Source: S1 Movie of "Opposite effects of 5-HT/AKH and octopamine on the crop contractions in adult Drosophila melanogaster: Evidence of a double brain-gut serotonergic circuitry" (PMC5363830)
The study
The authors open the abdomen of living adult flies to expose the crop, a sac-like foregut organ that stores ingested sugar solution. They record its muscle activity by video and with suction electrodes, and test how sugars, crop volume and neuromodulators (serotonin, adipokinetic hormone, octopamine) affect it.

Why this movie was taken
It is the untreated reference (basal state, Drosophila saline, no neuromodulator) for the movies with drugs. One panel, colour video through a stereomicroscope, whole restrained fly, head at left and abdomen at right. The strain is probably wild-type Canton-S, used for the matching figure; males, 3-7 days old. By the methods, flies were fed 125 nL of 100 mM sucrose with red amaranth dye, so the red body in the abdomen should be the dye-filled crop; no fluorescent marker. No clock, scale bar or labels; frame interval not stated, and many frames are duplicates.

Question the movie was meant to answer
With only saline on it, does the crop move or change shape, and if so how often, how much and where?

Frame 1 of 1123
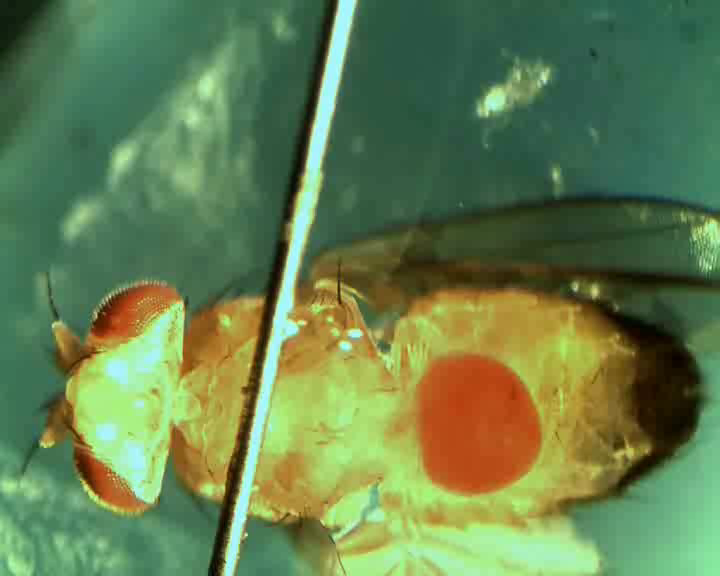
The crop is the fly's storage pouch for sugar meals, a blind sac off the foregut that lies in the anterior abdomen and connects forward through a narrow duct in the thorax. In flies generally, its wall is a thin epithelium lined with impermeable cuticle, so stored sugar is not absorbed there. A network of visceral muscle squeezes the sac, and together with the duct and its valves it moves fluid in or out, toward the midgut or back up the foregut. Nerves and hormones tune this pumping. Here only saline bathes the tissue, so the movie tests what the muscles do without added serotonin, adipokinetic hormone or octopamine.

In this fly, held by a rod across the thorax, the crop is well filled: the amaranth-dyed meal forms one large, rounded body spanning roughly half the abdomen's width. Its smooth, nearly circular outline, slightly flattened toward the thorax, suggests fluid pressure is stretching the wall, with no deep constriction at this instant. The dye has a sharp boundary, with no obvious leak; faint tinting just in front may mark the duct entrance, but that is uncertain. A single frame cannot distinguish resting muscle from a pause between contractions, so this outline is the baseline for judging later movement.

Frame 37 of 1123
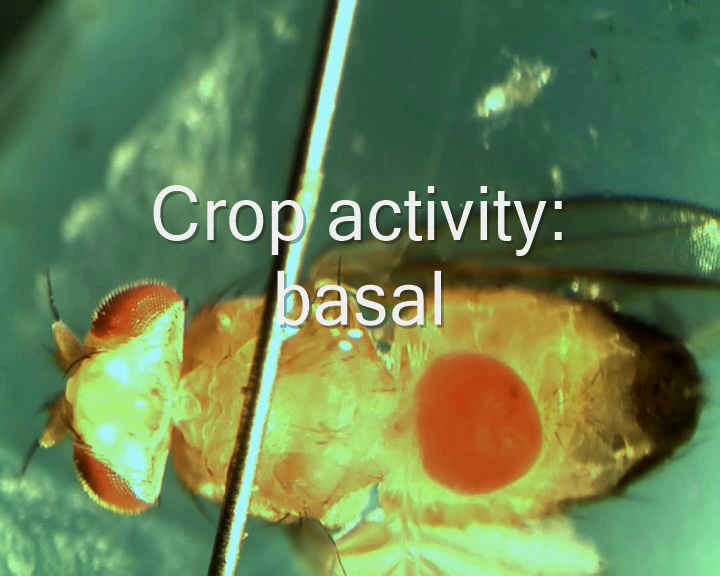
The fly is alive and pushes out the front of its head once, while the crop shows no clear contraction. The front of the head swells forward between the antennae into a pale, lobed projection, which stays out briefly and is fully withdrawn again before the end of the interval. This is most likely a proboscis extension: in flies, muscles and internal pressure unfold the soft rostrum and push the labellum out, and retractor muscles fold it back. Eversion of the ptilinum, the head sac used at emergence, could look similar but is unlikely in adults several days old. The trigger is not visible; spontaneous motor activity or struggling against restraint are both possible.

The crop keeps its size through extension and retraction, and no dye appears at the mouthparts, so this movement was not accompanied by visible emptying or regurgitation. Its margin on the fly's left dips inward by about 3% of the sac's radius around frames 13-25 and rounds out again. That could be a first, weak squeeze by the wall muscle, but it is close to the detection limit.

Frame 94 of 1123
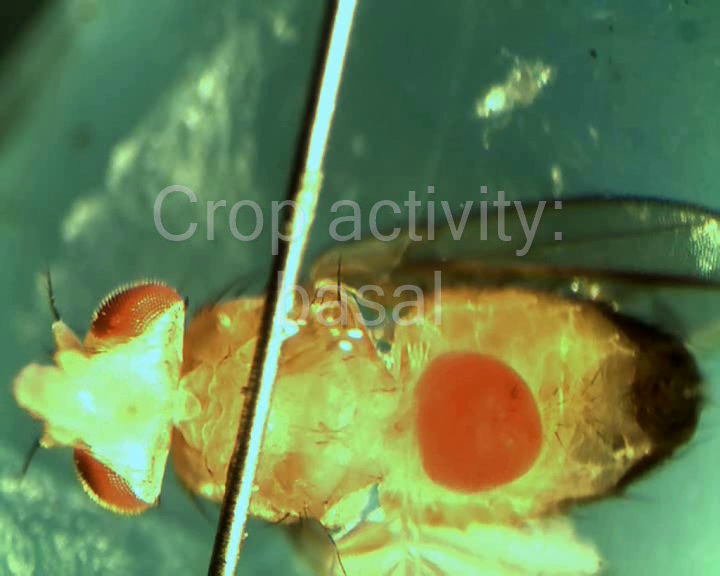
The crop muscles begin squeezing: the margin on the fly's left draws in twice, about 38 frames apart, and rounds out each time. The first squeeze (frames 41-55, deepest near 46) indents that side by about 8% of the sac's radius; the second (73-97, deepest near 84) reaches about 14% and narrows the sac by 6%. The tissue around the crop stays in place and the dyed area hardly changes, so wall muscle is probably displacing sugar solution within the sac, with no sign of emptying. By frame 94 the second squeeze has nearly relaxed.

The fly also repeats its head movement as a pulse. The front of the head is bulged out at 51-57, collapses within a few frames, stays flat for roughly twenty frames, and re-inflates within about eight to the same lobed shape, which is still out now.

The proboscis reading in my last note now looks weaker. The pale lobes cover the antennal bases, where a proboscis should emerge below them, and the frons swells as the marks near the ocelli shift or fade, while the eyes and antennae hold still. This fits soft cuticle or the ptilinum being inflated by hemolymph, though that would be unusual at 3-7 days and proboscis extension remains possible. Each crop squeeze starts before the head swells, so head pressure is unlikely to start it, though the two overlap.

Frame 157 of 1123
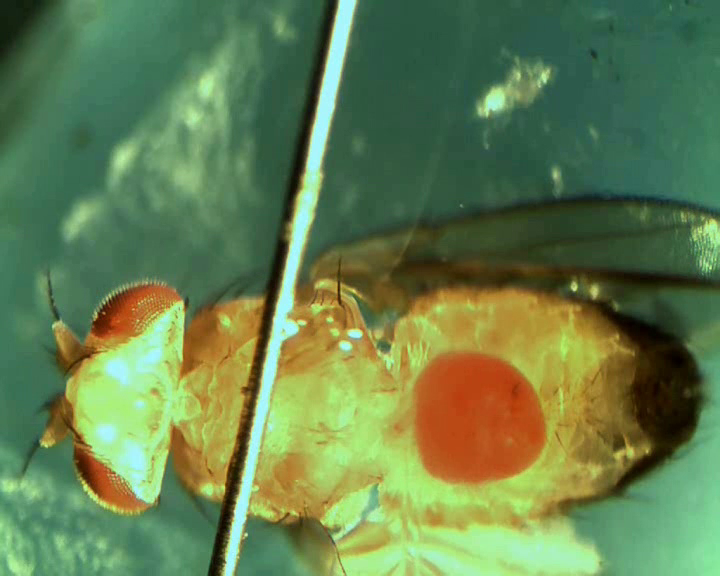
The crop wall keeps contracting rhythmically: the margin on the fly's left draws in from about frame 109 to 135, rounds out fully by 143, and is drawn in again at 157. Each squeeze indents that side by about 14-15% of the sac's radius, and at 157 the sac is about 8% narrower and 5% longer than at 143. The deepest points follow the last squeeze at about 38-frame steps, so a pacemaker in the muscle or its nerves is probably driving the wall at a steady beat. The dyed area changes little and no dye appears in front, so the muscle squeezes one side and shifts sugar solution within the sac without emptying it. The surrounding abdominal tissue stays still, which argues against a tilt of the whole sac.

The frons deflates quickly, between frames 125 and 135, and stays flat, uncovering the antennal bases and ocellar marks. This fits withdrawal of an inflated frontal membrane. The latest narrowing develops after 143, with the head already flat and still, so head pressure is an unlikely cause, although the squeeze at 109-135 overlaps a head pulse.

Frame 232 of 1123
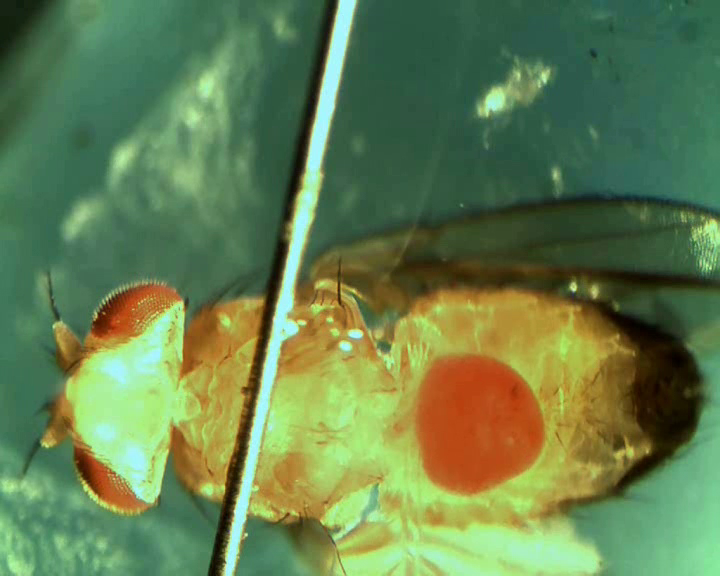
The crop wall completes one squeeze, makes another, and then contracts on its other side. The left-side squeeze under way at frame 157 is deepest near 160 and relaxes by about 169. The next (187-207) is deepest near 199, 38 frames later, with an indentation of about 16% of the radius and the sac 7% narrower. It passes along the margin from the rear-left, about 192, to the front-left, about 203, so muscle is probably activated in sequence toward the duct end. At 215-219 the front-right margin beside the duct draws in sharply, followed by the right side near 228. By 232 the sac is nearly round and the rear-left is just beginning to flatten again. No clear dye outflow appears, so the fluid seems to be stirred within the sac with no net emptying.

The fly inflates its frons twice, at about 159-171 and 197-209, and the frons then rests until about 227. It is now starting to swell again, covering the antennal bases and blurring the ocellar marks. This repetition suggests rhythmic hemolymph pumping by body muscles, though those muscles cannot be seen. Both head pulses overlap crop squeezes, but each squeeze begins about ten frames earlier, so the head pulse does not start it. A shared drive cannot be excluded.

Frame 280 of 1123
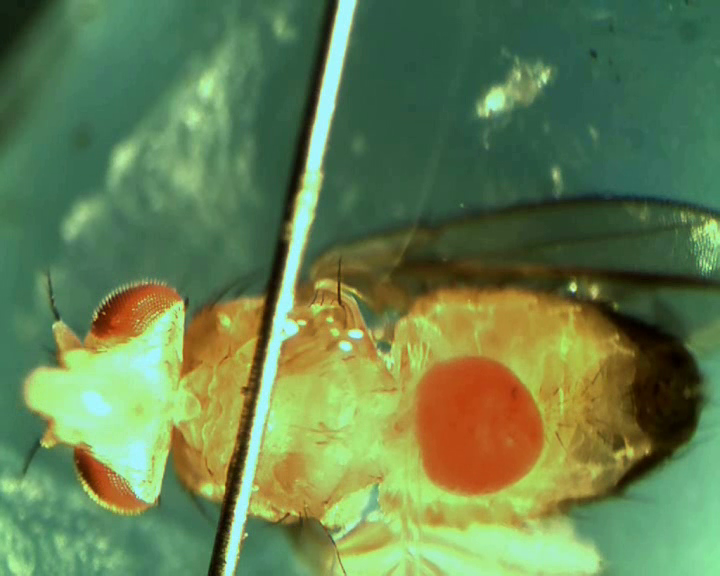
The crop wall makes one more squeeze and then rests, while the fly runs its head pulses. The margin on the fly's left draws in between frames 231 and 249, with the indentation passing from rear-left near 234 to front-left near 246. It is shallower than before, about 8% of the radius, and narrows the sac by only 3%, though it still arrives 38 frames after the last one. The right margin dips by about 3% near 251. From about 265 to 280 the sac is rounded, with no clear squeeze, so the steady beat has faded. The dyed area is steady and nothing indicates emptying.

The head swelling that was starting at frame 232 is subsiding by 244 and gone by about 253. The frons then rests flat for over twenty frames, until at least 275, and by 280 it projects fully between the antennae. Such fast inflation fits a sudden push of hemolymph, probably by body muscles, into soft cuticle. The ocellar mark shifts forward with the frons, which favors inflation of the head's upper surface over proboscis extension.

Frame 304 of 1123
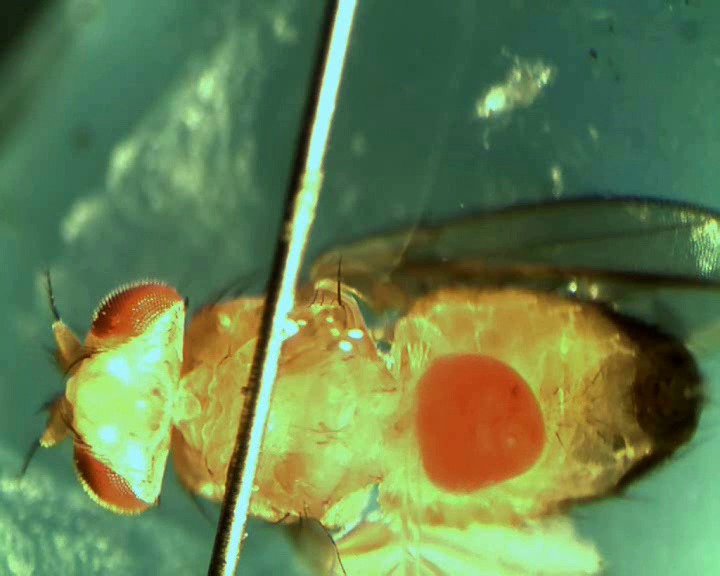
The crop wall contracts on the fly's right and then on the left. Between frames 285 and 297 the right and front-right margin draws in by about 10% of the sac's radius, deepest near 290, leaving the sac about 3-4% narrower and 2% longer. It rounds out, and by 301-304 the rear-left shoulder has flattened to a shallow dent while the right margin is full again. Muscle on opposite sides is therefore active in turn, pushing sugar solution across the sac. No dye moves forward, so this looks like mixing within the sac with no sign of emptying. The tissue around the sac does not move with it, which makes a roll an unlikely explanation.

The frontal membrane stays inflated until about 284, dimples into smaller lobes by 288, and is withdrawn by 296, with the ocellar marks moving back as it goes. This fits hemolymph pressure falling and the soft membrane folding in. The right-side squeeze overlaps the end of this head pulse, so slight mechanical coupling cannot be ruled out for it. The rear-left squeeze begins with the frons already flat, so head pressure does not explain it.

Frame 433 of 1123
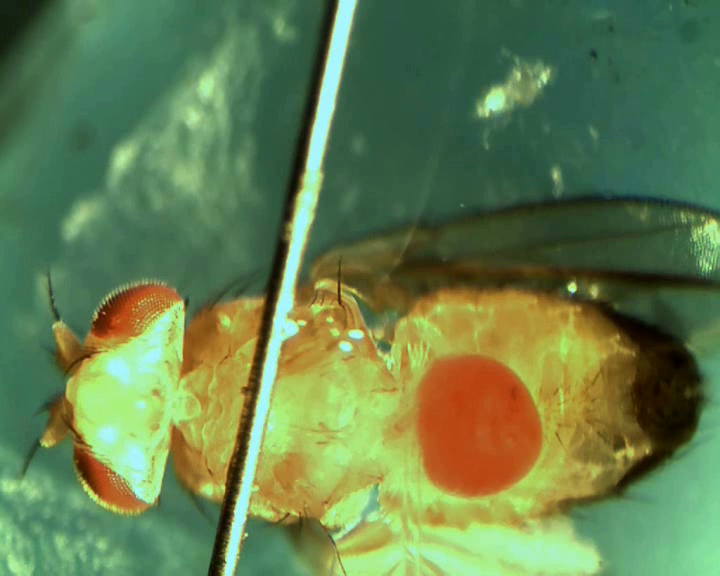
The crop wall finishes one squeeze, makes one more, and then falls quiet. The rear-left dent at frame 304 moves forward along the left margin, reaching the front-left by about 315, indents it by about 11% of the radius, and relaxes by 329. The front-right and right margin then draws in by about 10% near 346 and recovers by about 360. After that the sac stays rounded through 433. The dyed area stays almost the same and no new dye appears in front, so the stored sugar solution has been redistributed within the sac, with no sign of emptying.

The fly keeps pulsing its head throughout, with full projections starting near 319, 353, 381 and 419. The last swells at 415, projects fully at 419 and is nearly withdrawn by 429. A blurred, tan structure leads the pale lobes out at 415 and remains in front at 424. It may be a proboscis extending below the focal plane, so I should not have leaned so firmly toward frontal inflation. During the pulses at 381 and 419 the crop's margins move by less than 1% of the radius, so head inflation alone does not deform the crop, and the two movements can run separately.

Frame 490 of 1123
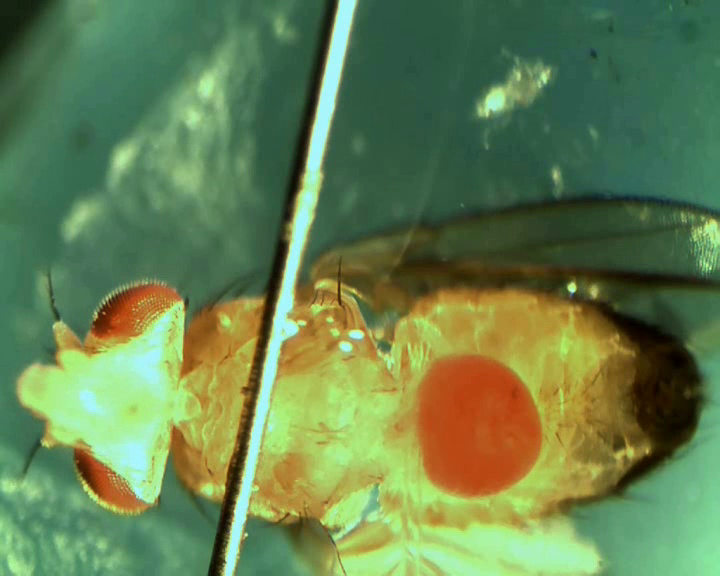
The crop muscles show no visible contraction over this interval. The sac keeps its rounded shape, with length, width and dyed area essentially unchanged and no new dye in the duct region. The squeezes seen earlier are therefore separated by quiet stretches in saline, although tonic muscle tension or small movements deeper in the duct could go unseen.

The fly keeps pulsing its head. The frons is fully projected at frame 454, flat by 459 and at rest through 477. The ocellar marks then blur at 481, and the lobes are fully out by 485 and held at 490. Both the rise and the collapse are fast compared with the rest, as expected if body muscles intermittently push hemolymph into compliant head cuticle. The pale lobes are themselves the leading edge here, with no separate tan structure ahead, so this pulse does not strengthen the proboscis reading. The lateral margins of the crop move by less than 0.5% of the radius during these two pulses, which suggests separate control.

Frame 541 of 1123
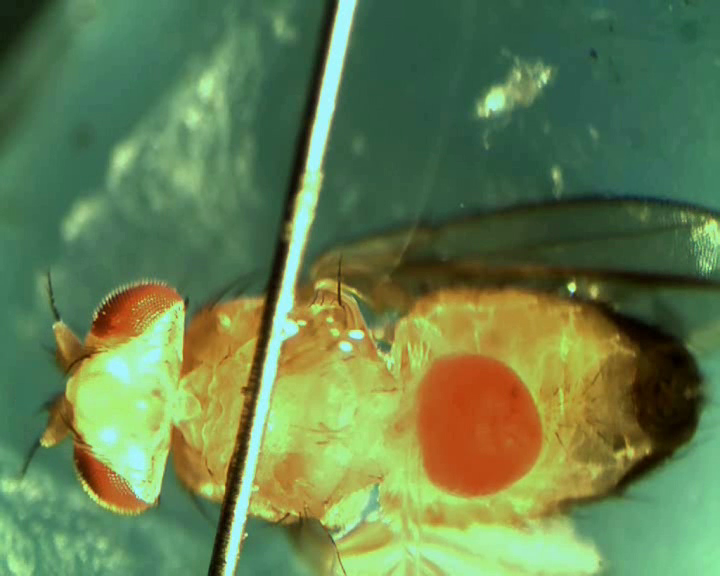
The crop muscles stay visibly quiet for a second interval in a row: the sac keeps its rounded outline, size and dyed area through rest and one complete head pulse, and no dye moves into the duct region. The margin on the fly's left settles inward by about 3% of the radius near frame 517 and recovers, a change too small to call a squeeze with confidence. In saline alone, local squeezes are therefore separated by long pauses in which the wall simply holds its load of sugar solution.

The head keeps pulsing. The frons is flat from frame 505 to 519, begins to swell by 523, projects fully at 527 and is back at rest by 541. Full projections since frame 419 recur about every 28-44 frames, a loose rhythm that suggests repeated bursts of body-muscle activity pushing hemolymph forward. A blurred tan tip appears as the swelling starts and again as it collapses, reaching nearly as far at 532 as the sharp leading lobe did at 527. The two are probably one structure passing through focus, or blurred by motion, so the tip's absence at frame 490 did not argue against a proboscis.

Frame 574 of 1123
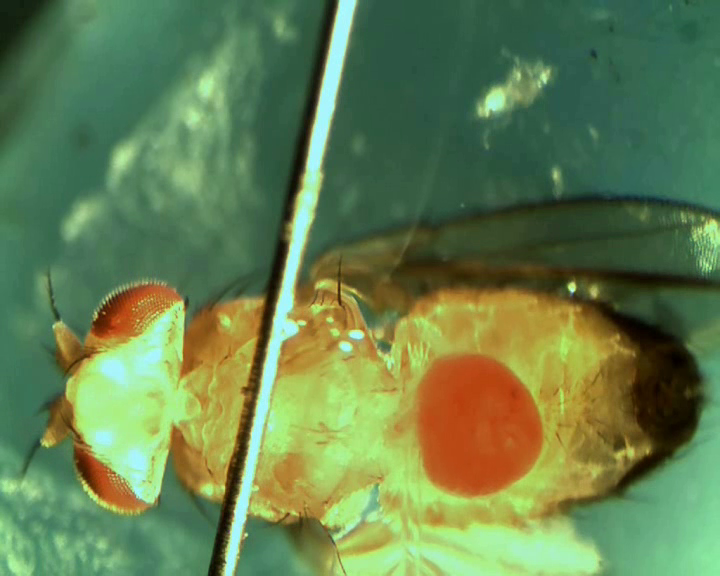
The crop muscles start contracting again after the long pause. The margin on the fly's left draws in between frames 545 and 561, deepest near 550, by about 7% of the sac's radius, leaving the sac about 4% narrower. The indentation reaches the front-left a few frames after the side, then the wall rounds out, and the sac is back to its resting shape by 573. The dyed area barely changes and no dye enters the duct region, so this is a modest local squeeze that shifts sugar solution within the sac.

The fly makes one more head pulse. The frons rests until about frame 552, the ocellar marks blur by 557, the lobes project fully at 563, and the frons is nearly back at rest by 574. Full projection comes 36 frames after the last, within the earlier loose rhythm. The crop squeeze is already at its deepest before the head swells, so the head pulse does not cause it.

At 569 a faint tan tip stays almost as far forward as the lobes were at 563, while the pale frons has already drawn back. This fits a proboscis or membrane tip folding down last, but blending of neighbouring video frames could leave the same ghost, so its identity remains open.

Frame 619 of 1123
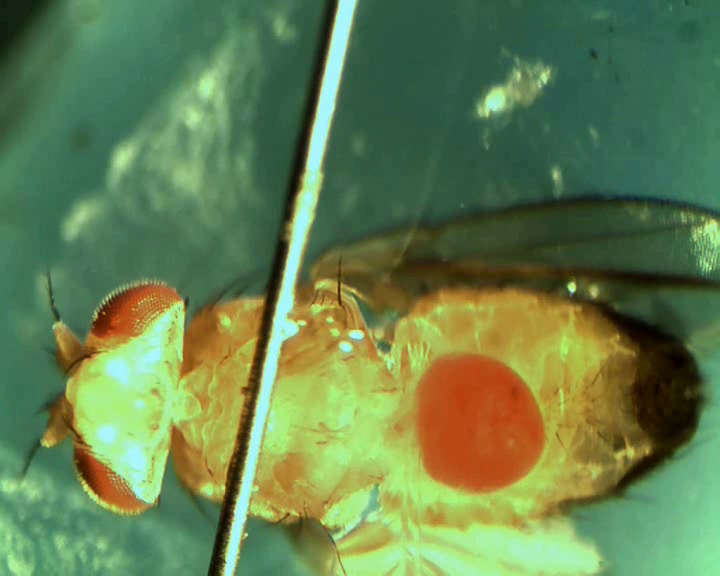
The crop muscles contract twice in this interval, both times on the fly's left. The margin draws in at about frames 577-595 and again from about 609, each time by about 9% of the sac's radius, leaving the sac 4-5% narrower. The two deepest points are about 32 frames apart, as is the first from the previous squeeze, so a beat has returned after the pause. In each, the indentation passes from the rear-left toward the front-left over roughly ten frames. At 619 the second is relaxing. With dyed area steady and no outflow visible, the wall is moving sugar solution within the sac while still holding its load.

The fly makes another head pulse. The frons rests with sharp ocellar marks through frame 589, projects fully at 597, and has drawn back from between the antennae by 604. This peak comes 34 frames after the last. The ocellar marks return more slowly, still faint at 604, clearer at 611 and sharp by 619, which suggests a sudden pressure drop followed by slower settling of the soft cuticle or hemolymph. The pulse falls between the two crop squeezes, so here the two rhythms are out of step. At full projection the rounded, tan-rimmed tip looks continuous with the pale frons, favoring one inflated membrane, though a proboscis lying beneath cannot be excluded.

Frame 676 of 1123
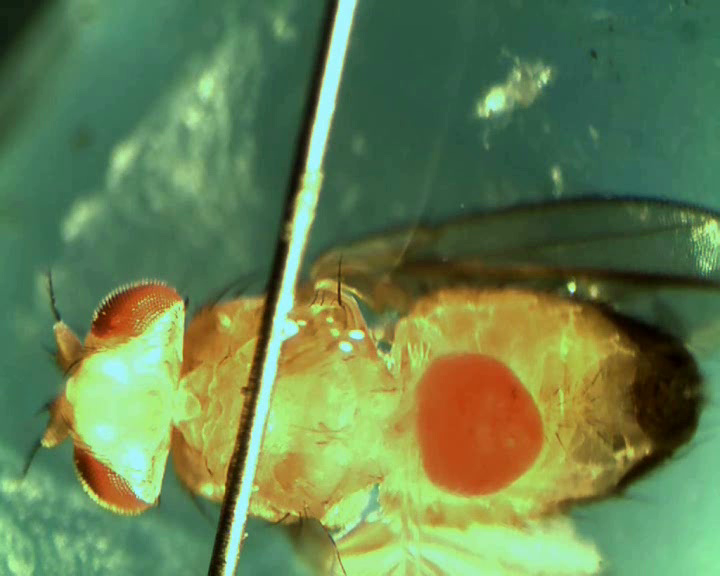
The crop wall relaxes from the squeeze ending at frame 619 and makes another, stronger one. Between about frames 637 and 655 the margin on the fly's left draws in by about 12% of the sac's radius, deepest near 645, narrowing the sac by 6%, and it then bulges out to its full width by 676. The right margin dips by only about 2% near 625 and 661, close to the detection limit. The left-side beat continues at about 30 frames after the previous squeeze. No dye moves forward, so the muscle again shifts sugar solution within the sac with no sign of emptying.

The fly's head inflation is held at full projection from frame 640 to 645 and is still far forward at 649. It collapses by 653, and the ocellar marks sharpen by 663, repeating the quick drop and slower settling. At 676 those marks blur again with the frons still between the antennae, probably the start of another pressure rise. The crop squeeze and the head pulse coincide here, although the previous head pulse fell between squeezes, so this overlap need not mean that one drives the other.

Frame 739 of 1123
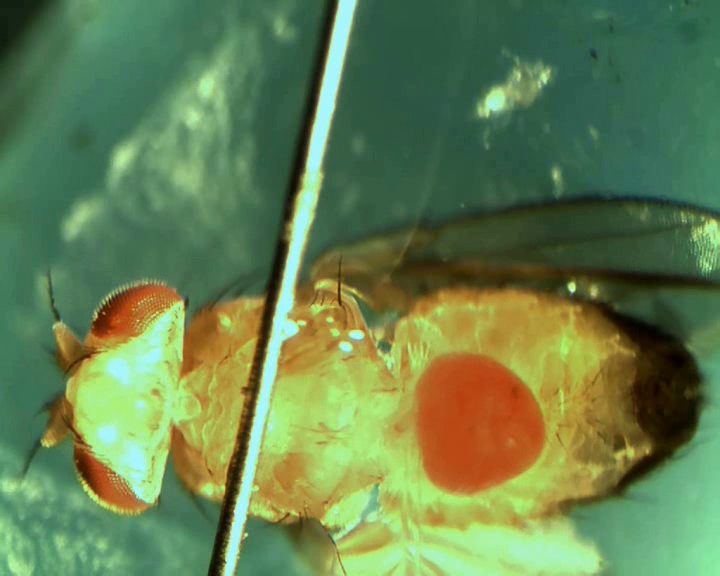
The crop muscles make one of their strongest squeezes so far and then a second on the opposite side. From about frame 685 the rear-left margin is pulled in; the dent becomes slightly concave and moves forward along the left side to the front-left by about 695, then fills out by 707. It indents the margin by about 15% of the sac's radius and narrows the sac by about 8%. Near 713 the rear-right margin draws in by about 10% and relaxes, and by 737-739 the rear-left is flattening again. A moving dent, with the surrounding tissue still, is what sequential contraction of the wall muscle would produce, not a roll of the sac. The dyed area stays nearly the same and no dye advances toward the duct, so fluid is mixed within the sac without visible emptying.

The fly drives two head pulses. The frons is out at about 679-687 and drawn back by 689; it then rests through 707, is rising by 712, stays fully projected at 717-721, and has drawn back by 730, while the ocellar marks sharpen only by 739. The forward shift of those marks again favors hemolymph inflating soft frontal cuticle, although a proboscis moving underneath remains possible. The deepest left squeeze, near 693, falls just after the first pulse has collapsed, so inflated head pressure does not sustain it.

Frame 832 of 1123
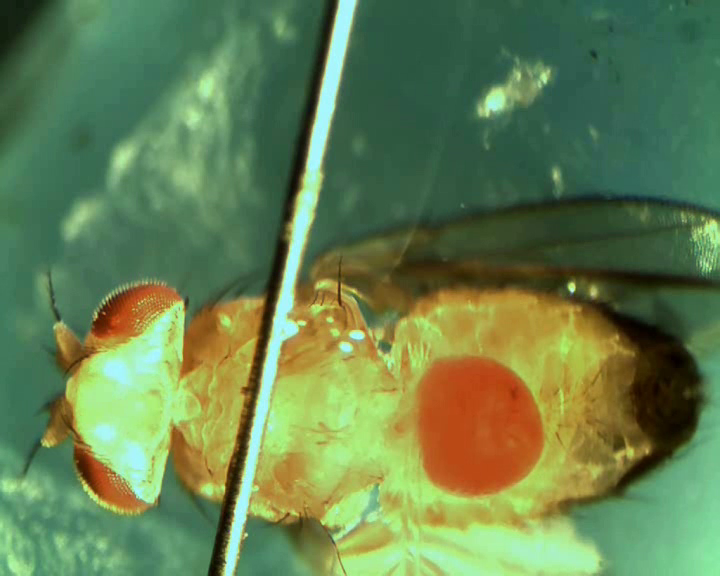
The crop wall contracts repeatedly, mostly switching sides. The margin on the fly's left draws in at about frames 737-755, indenting it by 12% of the sac's radius and narrowing the sac by 7%. The right margin follows near 763, by about 10%. The left draws in again at 773-791, by about 11%, then the right dips near 791 and the front-right near 815, by about 5-8%. Successive left and right squeezes are roughly 20 frames apart at first, so muscle on the two sides seems to fire in turn and push sugar solution back and forth. By 831 the sac is rounded again. No dye moves forward, so there is no sign of emptying.

The fly inflates its frons at about 759-767 and holds it fully projected again from frame 796 to 805, dropping it by 809. The ocellar marks return gradually and are sharp by 819, again a quick pressure loss followed by slower settling. By 832 they blur while the frons is still flat, probably as the next hemolymph push begins. The first head pulse overlaps a right-side squeeze, while both left-side squeezes come when the frons is flat, so no single phase links the two.

